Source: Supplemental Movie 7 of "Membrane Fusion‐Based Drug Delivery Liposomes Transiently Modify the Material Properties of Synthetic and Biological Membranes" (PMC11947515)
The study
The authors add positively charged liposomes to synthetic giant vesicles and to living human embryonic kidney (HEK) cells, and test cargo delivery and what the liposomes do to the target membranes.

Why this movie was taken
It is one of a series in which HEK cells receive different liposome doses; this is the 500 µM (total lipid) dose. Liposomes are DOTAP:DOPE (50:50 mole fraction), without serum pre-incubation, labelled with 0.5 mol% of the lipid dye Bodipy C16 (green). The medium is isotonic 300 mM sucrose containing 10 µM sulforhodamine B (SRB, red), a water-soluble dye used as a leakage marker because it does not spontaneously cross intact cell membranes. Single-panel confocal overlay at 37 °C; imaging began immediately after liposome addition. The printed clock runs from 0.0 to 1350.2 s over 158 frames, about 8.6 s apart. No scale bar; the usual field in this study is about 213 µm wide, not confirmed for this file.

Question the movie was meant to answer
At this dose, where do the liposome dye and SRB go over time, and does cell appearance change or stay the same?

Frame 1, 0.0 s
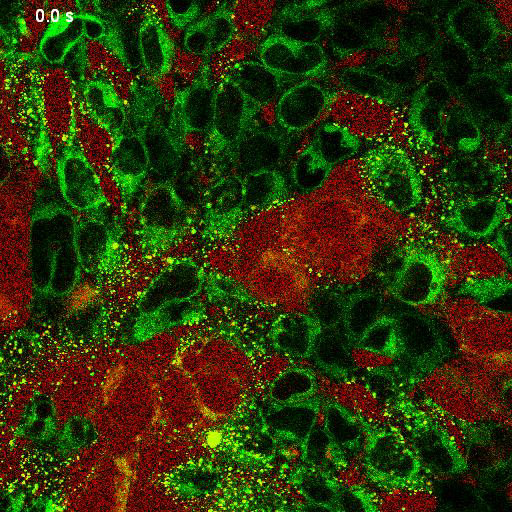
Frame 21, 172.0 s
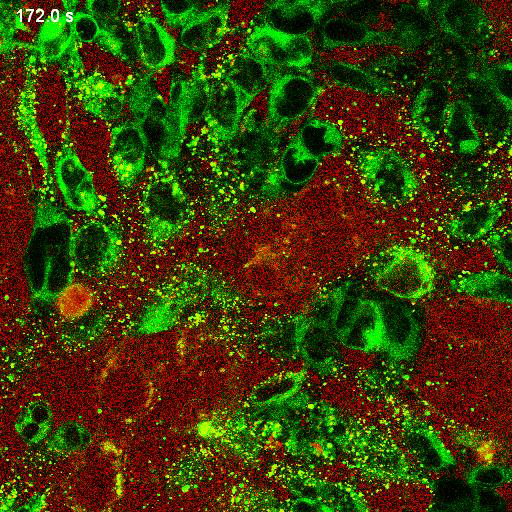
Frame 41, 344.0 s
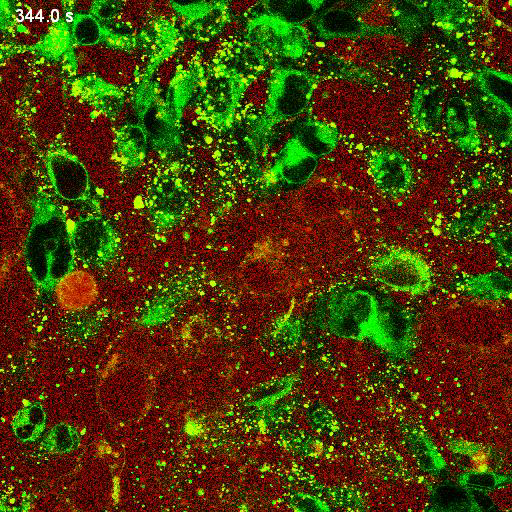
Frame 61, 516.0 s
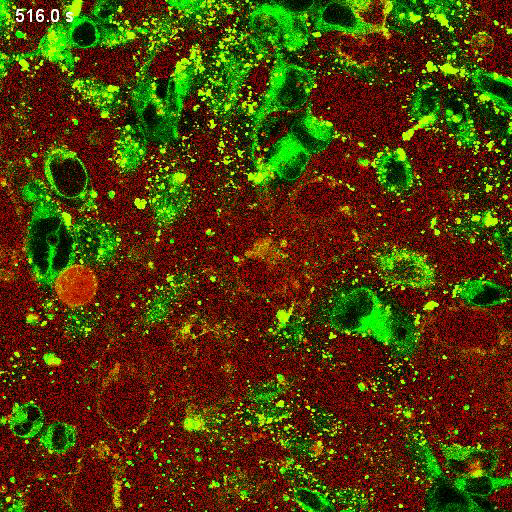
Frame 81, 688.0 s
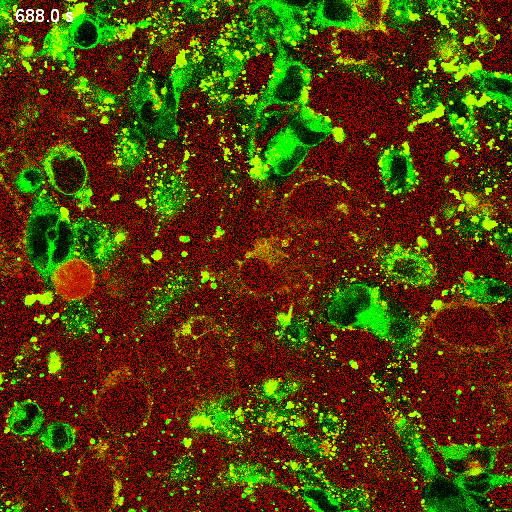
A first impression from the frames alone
Leaky cells start with little Bodipy but SRB-tinted membranes, while sealed cells are Bodipy-rich with no SRB rim. From the first frame, the strongest diffuse Bodipy uptake is in cells that exclude SRB. SRB-filled cells show only faint internal strands carrying both dyes, and gain rims slowly. If simple insertion of liposome lipid caused early leakage, leaky cells should be at least as loaded with Bodipy. The inverse pattern suggests that spread of the lipid dye needs a living, continuous membrane system, or that these cells were already dead. SRB is anionic and may report accessible positive charge. The lack of an SRB rim on Bodipy-rich sealed cells could then mean that DOTAP is neutralised, internalised, or did not accompany the dye. The two-channel ratio might therefore separate bound liposomes from merged lipid.

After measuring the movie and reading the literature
Cells leaky from the start take less dye
Cells already filled with red dye when filming began held little liposome dye, but two cells that leaked later stayed rich in it while red appeared in the same membranes, so the pattern probably reflects when a cell leaked and where the red dye can reach.

The tests that would settle cause are missing: there is no frame before liposome addition, no z-stack, no labelled DOTAP and no neutral leakage dye. What follows is what one optical plane can show.

At 500 µM liposomes, the first frame contains HEK cells that exclude SRB and cells filled with it. Seven of seven filled regions carry no more Bodipy than the medium (15-23 against 13-31), although one may be medium itself. Their strands carry both dyes (3 of 3). Five of eight sealed cytoplasm regions are brighter than every strand, but three are dimmer than every strand. The contrast is real but not a rule.

Cells that change state are more informative, and I followed two. Both were Bodipy-rich when they leaked. In cell B, nuclear red rose from 19 to 57 while red in its Bodipy-rich cytoplasm rose from 40 to 90 and green went from 155 to 182. In cell A, nuclear red rose from 12 to 44 by frame 91 and cytoplasmic red from 20 to 88. Its green dipped from 192 to 133 around leak onset and recovered to 169, and its cytoplasmic red started rising before its nucleus. Later reddening is inflated by settling aggregates. One sealed cell stayed dark to frame 155.

Other movies split. In Movie 6 (400 µM), two leaky cells had green 60 and 68 against 144 in one sealed cluster. In Movie 5 (100 µM), one leaky ring was strongly Bodipy-positive (green 104, red 132), contrary to the pattern. In SRB-only Movie 4, intact cells had no rims but one blob stained brightly.

The best explanation, about 70%, is order and access: cells open early did not build up lipid dye, and SRB marks whatever internal material it reaches. Earlier death is inferred; rapid killing before frame 1 remains possible, and the filled area looks larger than 5% of cells. The source paper already states that about 5% of cells are intrinsically permeable, most likely dead, and that SRB binds intracellular structures in chemically permeabilised cells; I read the Fig. S20 legend but could not see its images. Fig. 5F shows the same green and yellow-rimmed cells, with leaky rims bright in both dyes.

So the 'already dead' alternative is favoured, and the inference that DOTAP was neutralised or left behind is not supported: lack of SRB inside a sealed cell is expected from its barrier. One point stays open. One usable sealed outer edge showed no red excess where two leaky rings did. One edge cannot decide it. What remains new is small: low Bodipy in cells filled at frame 1, but not in two later converters.

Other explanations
- DOTAP neutralised, internalised or separated from the dye in sealed cells (about 10% as main cause). For: 1 of 1 usable sealed edge has no SRB excess although SRB reaches it. Against: for internal membranes an intact plasma membrane is enough, and 2 of 2 converters reddened on leaking. Leaking exposes protein and both leaflets, so leaky rims are not a like-for-like control.
- Rapid killing by liposomes before frame 1 rather than earlier death (about 25%, overlapping with the best explanation). Not separable without pre-addition frames.
- Dye transfer without fusion. Bodipy C16 is a fatty-acid-type dye (established knowledge; product not checked) and the supplement warns of 'transfer of dye without fusion'. Compatible; not separated here.
- Leaky cells load, then lose Bodipy. Cell A dropped about 30% from its peak, then recovered; B did not fall. Not excluded for frame-1 cells.
- Low lipid load predisposes to leakage. Both tracked converters were well loaded, against.
- Focus and cell height: likely adds to the contrast; cannot produce dark sealed nuclei.
- Green bleed-through into red: rejected.

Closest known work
- PMC11947515 (source, opened): nearest. Pictures sealed green and leaky yellow-rimmed cells, and already explains SRB tint and initially permeable cells. Left as new: only that cells SRB-filled at frame 1 are low in Bodipy, while two later converters are not.
- PMC6268766 (opened, keyword passages): DOPE/DOTAP liposomes carrying Bodipy FL-sphingomyelin and DiR; the two dyes separate in living cells, so one dye need not report another lipid. No leakage marker or leaky-versus-sealed comparison in the passages read.
- PMC11936020 (not opened; abstract opening): dissociated label can mimic particle signal.
- PMC5855568 (not opened; abstract opening): composition decides fusion or endocytosis.
- Four searches gave no closer paper; the index covers titles and abstracts of open papers only.

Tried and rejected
- Red areas as mere gaps: rejected for the central and lower-left regions (strands, nuclear outlines, red above medium); not for the left edge.
- Green bleed-through: rejected.
- Whole-field green-red binning: not used, gaps and leaky cells share red values.
- Sealed edges at (18,415) and (40,178): not used, aggregate or neighbouring leaky membrane.
- Movie 5 'leaky orange' number: not used, its box includes sealed neighbours.
- Movie 6 legend says no cells became permeable, yet two SRB-filled orange-rimmed cells appear; plane movement prevents saying they became leaky during filming.
- Cell A filled slowly and incompletely, unlike 'all-or-none' endpoint filling: one cell, not pursued.
- My earlier statement that cell A's Bodipy 'does not fall' was too strong and is corrected: it dipped, then recovered.

